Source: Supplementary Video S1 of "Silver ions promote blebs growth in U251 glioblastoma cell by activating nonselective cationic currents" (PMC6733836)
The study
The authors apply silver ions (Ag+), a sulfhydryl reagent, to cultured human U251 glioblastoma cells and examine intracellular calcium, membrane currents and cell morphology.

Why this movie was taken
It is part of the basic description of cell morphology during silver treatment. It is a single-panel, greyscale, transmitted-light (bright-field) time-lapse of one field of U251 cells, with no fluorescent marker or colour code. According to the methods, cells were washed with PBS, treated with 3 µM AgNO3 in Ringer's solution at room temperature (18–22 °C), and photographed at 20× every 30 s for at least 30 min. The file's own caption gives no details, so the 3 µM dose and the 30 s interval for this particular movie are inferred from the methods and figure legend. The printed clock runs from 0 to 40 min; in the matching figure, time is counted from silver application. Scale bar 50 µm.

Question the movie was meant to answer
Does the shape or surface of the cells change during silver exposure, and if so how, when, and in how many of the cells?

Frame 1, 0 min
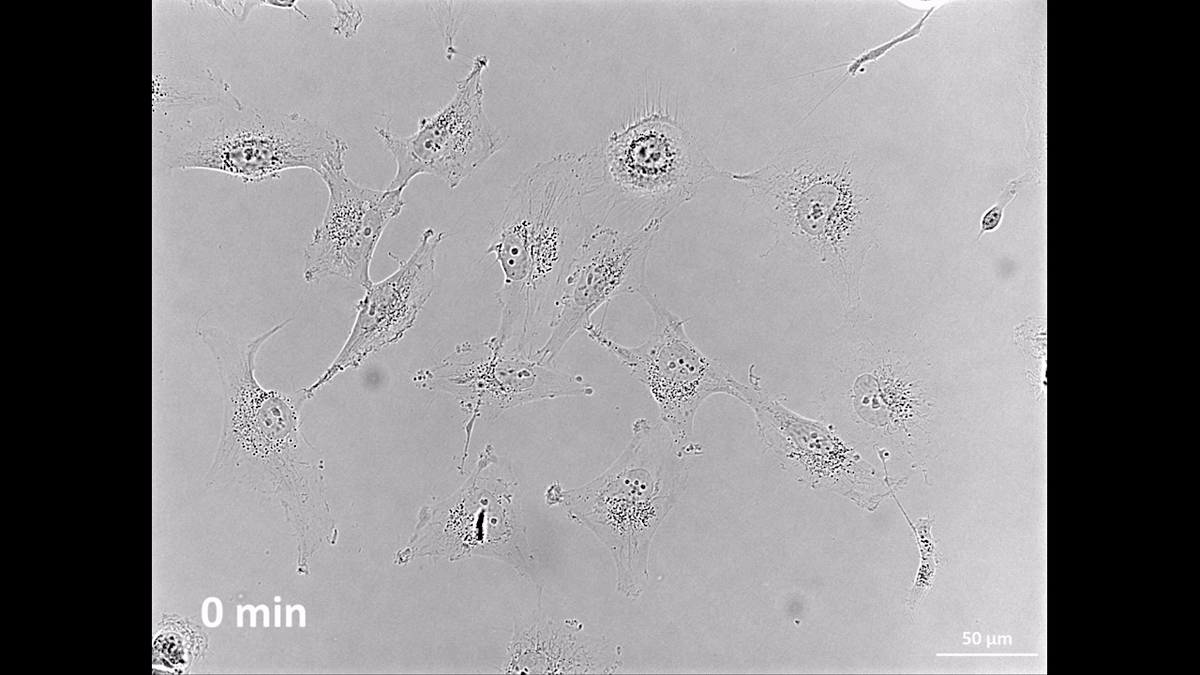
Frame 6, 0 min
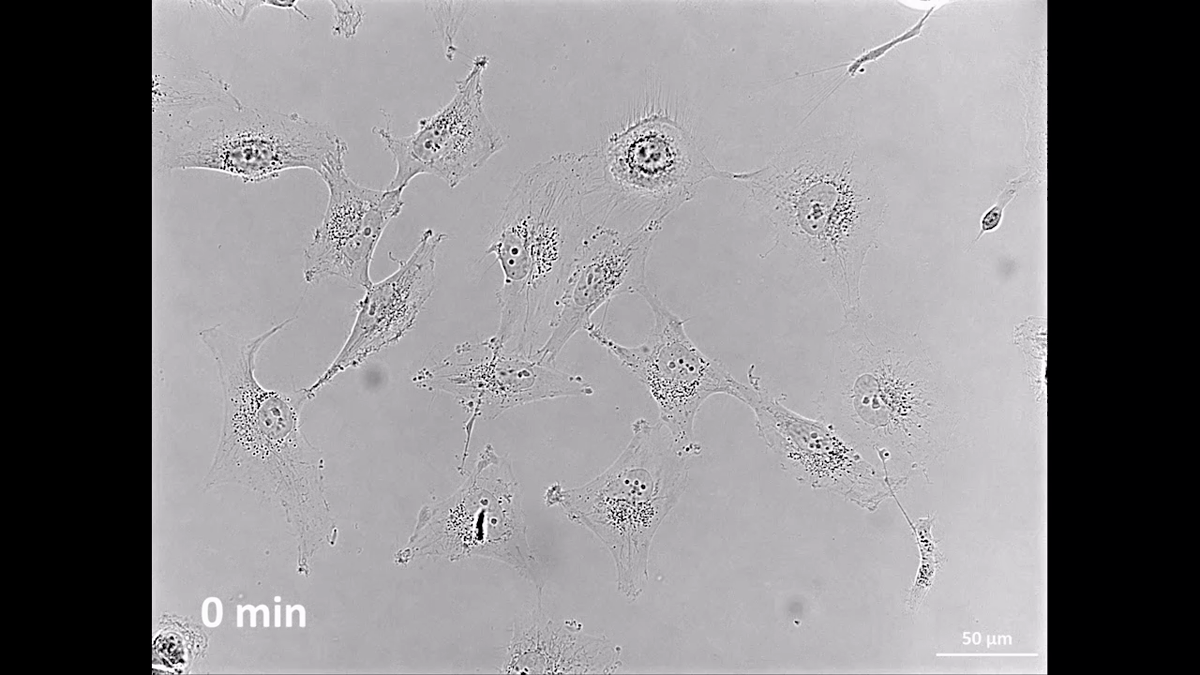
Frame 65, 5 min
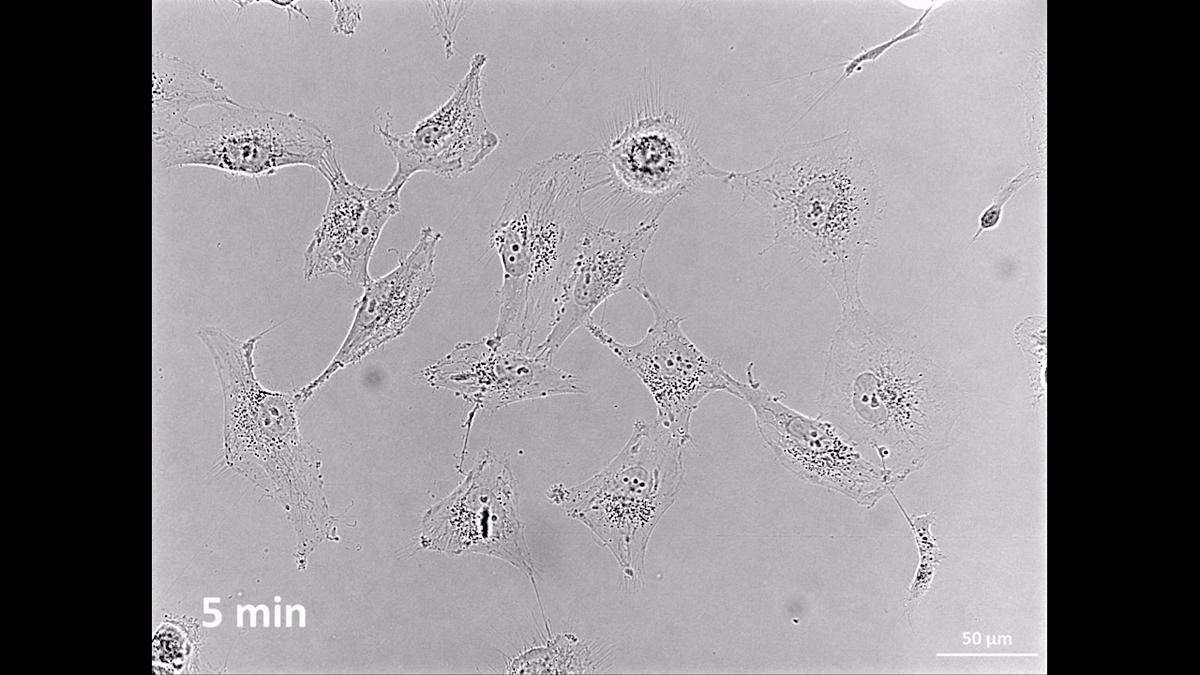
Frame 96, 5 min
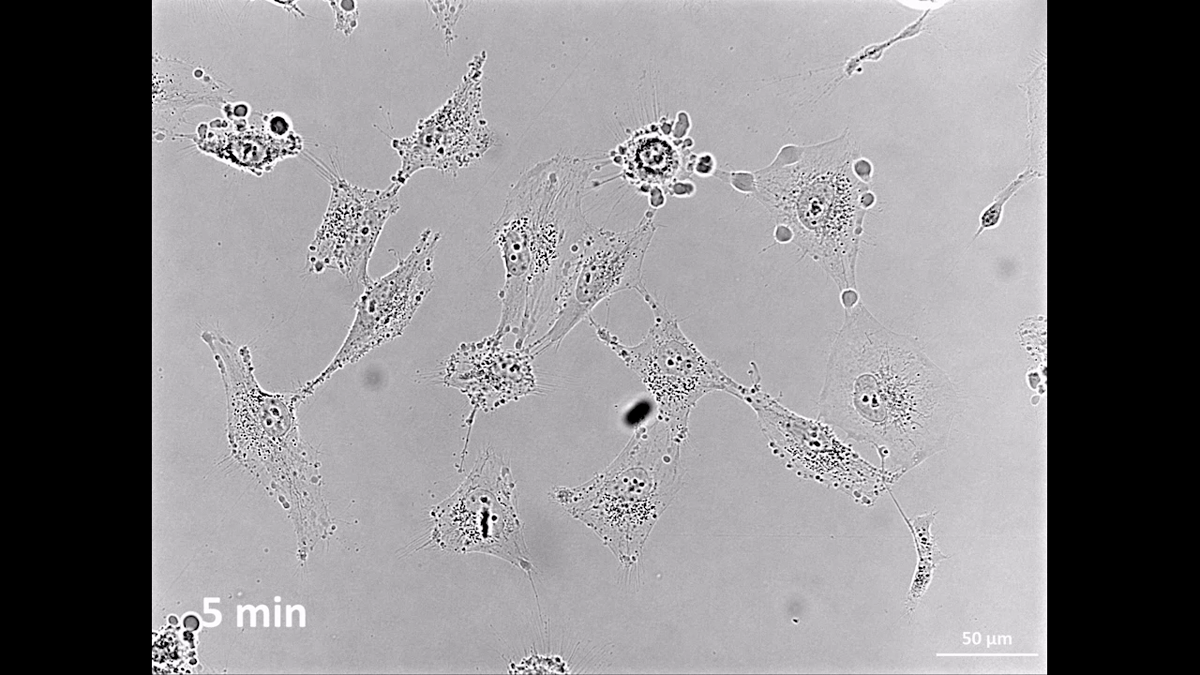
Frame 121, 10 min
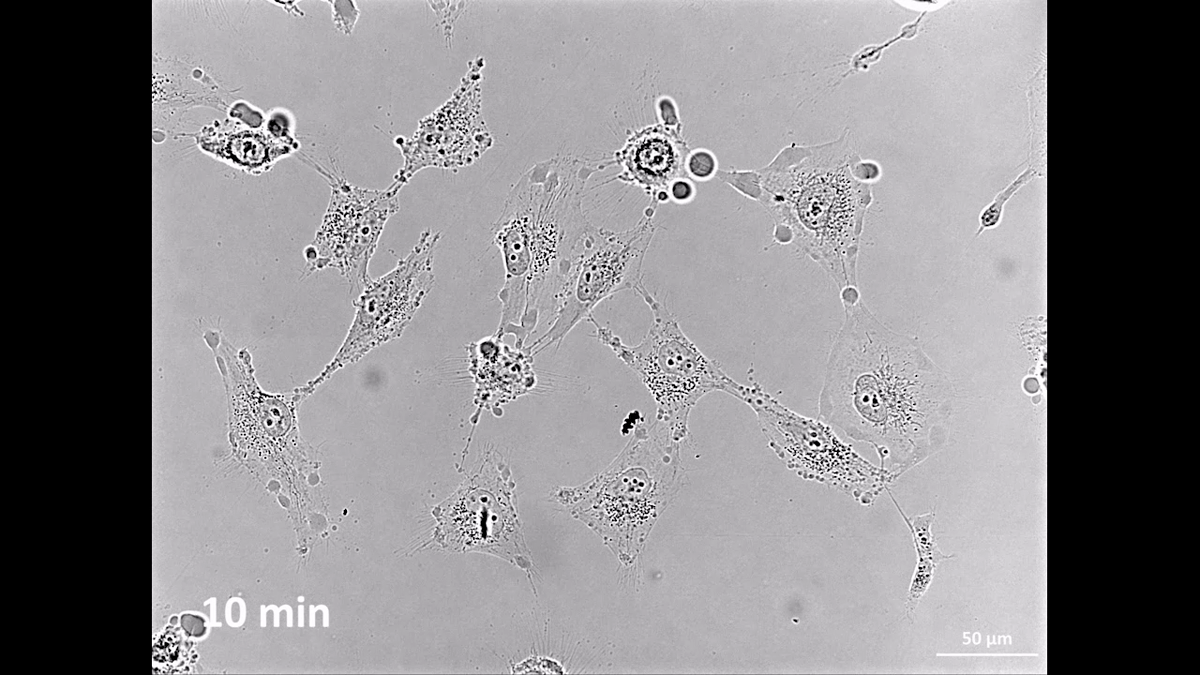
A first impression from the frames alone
Small marginal beads appear nearly together across the field, although large blebs start at very different times. Seen: at frame 68 the margins of most spread cells are fairly smooth. By frame 81 cells that do not touch all carry small dark beads, two already have large blebs, and the spindle-shaped cell has pulled in. Large blebs on other cells follow minutes to over ten minutes later. Inference: there may be two steps, a near-synchronous early event (a common threshold in thiol binding, calcium entry or contraction) and a later cell-specific cortical failure. The notes stress only the variable second step.

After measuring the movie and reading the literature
Silver-treated cells bead together, then balloon separately
In one movie of silver-treated tumour cells, 13 of 15 scorable cells reached half of their tiny edge beads within the same minute or so, whereas their large balloon-like blebs first appeared over a span of about seventeen minutes.

The tests that would settle the cause, a mock solution change, a calcium indicator and a timed silver front, cannot be run on this single movie. What can be tested is timing, and there the first reader's observation holds in a narrower form.

Each image lasts five file frames and 30 s. New dark spots stay at 14-22 up to frame 73, then reach 59, 96 and 113 in the next three images. Thirteen of fifteen scorable cells reach half of their beads between 7.5 and 8.5 min; two further small cells had too few beads to score. Focus and drift do not explain it: a filament beside the cells keeps its contrast and shift is at most 0.1 pixel over frames 68-98.

Large blebs in the same fifteen cells start between 7.5 and about 25 min. Across 27 analysis settings the bead spread (IQR 0.5-3.1 min) was always smaller than the bleb spread (6.9-10 min), even allowing two minutes of scoring error. The blebs were scored by eye, unblinded; an automatic detector was abandoned because it fired on granules, and its raw output did not show the wider spread.

Several results narrow the claim. At frame 83 only 12 of 17 cells have three or more new beads. The first bead is less synchronous than the bulk rise, 4 to 9 min at the default setting, and depends on threshold and baseline. Four or five cells carried beads before frame 68. The flat right cell never shows dark beads, and in the two earliest cells beads and sizeable blebs arrive together.

Two separate steps are possible but not shown. Beads enlarge or fuse in place in two cells inspected; in two others they fade to pale patches that later round up. Bead time did not predict bleb time in most settings. A common start is also what bath-applied silver would give.

The source paper holds most of the story: beads becoming one large bleb (Fig. 6A), frequency rising before size (Figs 6B,C and 7C), and a proposal that calcium induces blebs while sodium enlarges them. A later silver nanoparticle paper repeats blebbing and its calcium dependence. What remains is a per-cell timing comparison in 15 cells of one movie, a detail that five-minute sampling hides.

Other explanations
1. Synchrony merely reflects shared drug arrival. For: superfusion at 2 ml/min; arrival time in this field unknown. Against: if clock 0 is silver addition, the roughly 7 min delay exceeds the roughly 1 min calcium rise in S1A. About 50% as a contributor; compatible with the best explanation.
2. Two distinct steps, an early common threshold and a later independent failure. For: fading beads in 2 cells, bulges without dark beads in 1, weak bead-bleb timing correlation. Against: beads become blebs in place in 2 cells examined; the two earliest cells have no resolved gap. About 20%.
3. Cell height and contrast: tall cells show blebs early, flat cells late and pale, widening the apparent bleb spread. About 30% as a contributor; not tested.
4. Focus or optical step: against, by stable static structures and registration. <3%.
5. Handling rather than silver: no mock movie. S5 shows silver plus blockers without blebs at 30 min, but says nothing of beads at 8 min. About 3%.

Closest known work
Nearest, opened: PMC6733836 (source). Same movie, beads, fusion and induction/growth scheme; it gives 5-min population values, and what is left as new is only the per-cell timing comparison. Opened at bleb passages: PMC13186830, silver nanoparticles on U251, same imaging; blebs at about 10 min growing to about 200 um2, reduced without calcium; no per-cell spread in those passages. Abstracts only, not opened: PMC7817837 (calcium in expanding blebs), PMC5709380 (bleb initiation model), PMC3513597 (sodium influx and necrotic blebbing). Searches covered titles and abstracts, so absence is weak evidence.

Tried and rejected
An automatic large-bleb detector was rejected: it fired on granules and margins and gave onsets before visible blebs. Its raw output would have shown blebs no more spread than beads (bleb IQR 6.5-9 min, SD 3.4; bead >=3 IQR 7.5-8.5, SD 5.2 including two small cells), so the large-bleb half of the claim rests on unblinded eye scoring. First-bead onset proved sensitive to threshold and baseline. Bead counts are underestimated where old granules mask new beads, especially in the spindle cell. Bead-to-bleb lineage was inspected in a few cells, not traced in all 15. Mock, calcium-free and indicator tests cannot be run on this material.

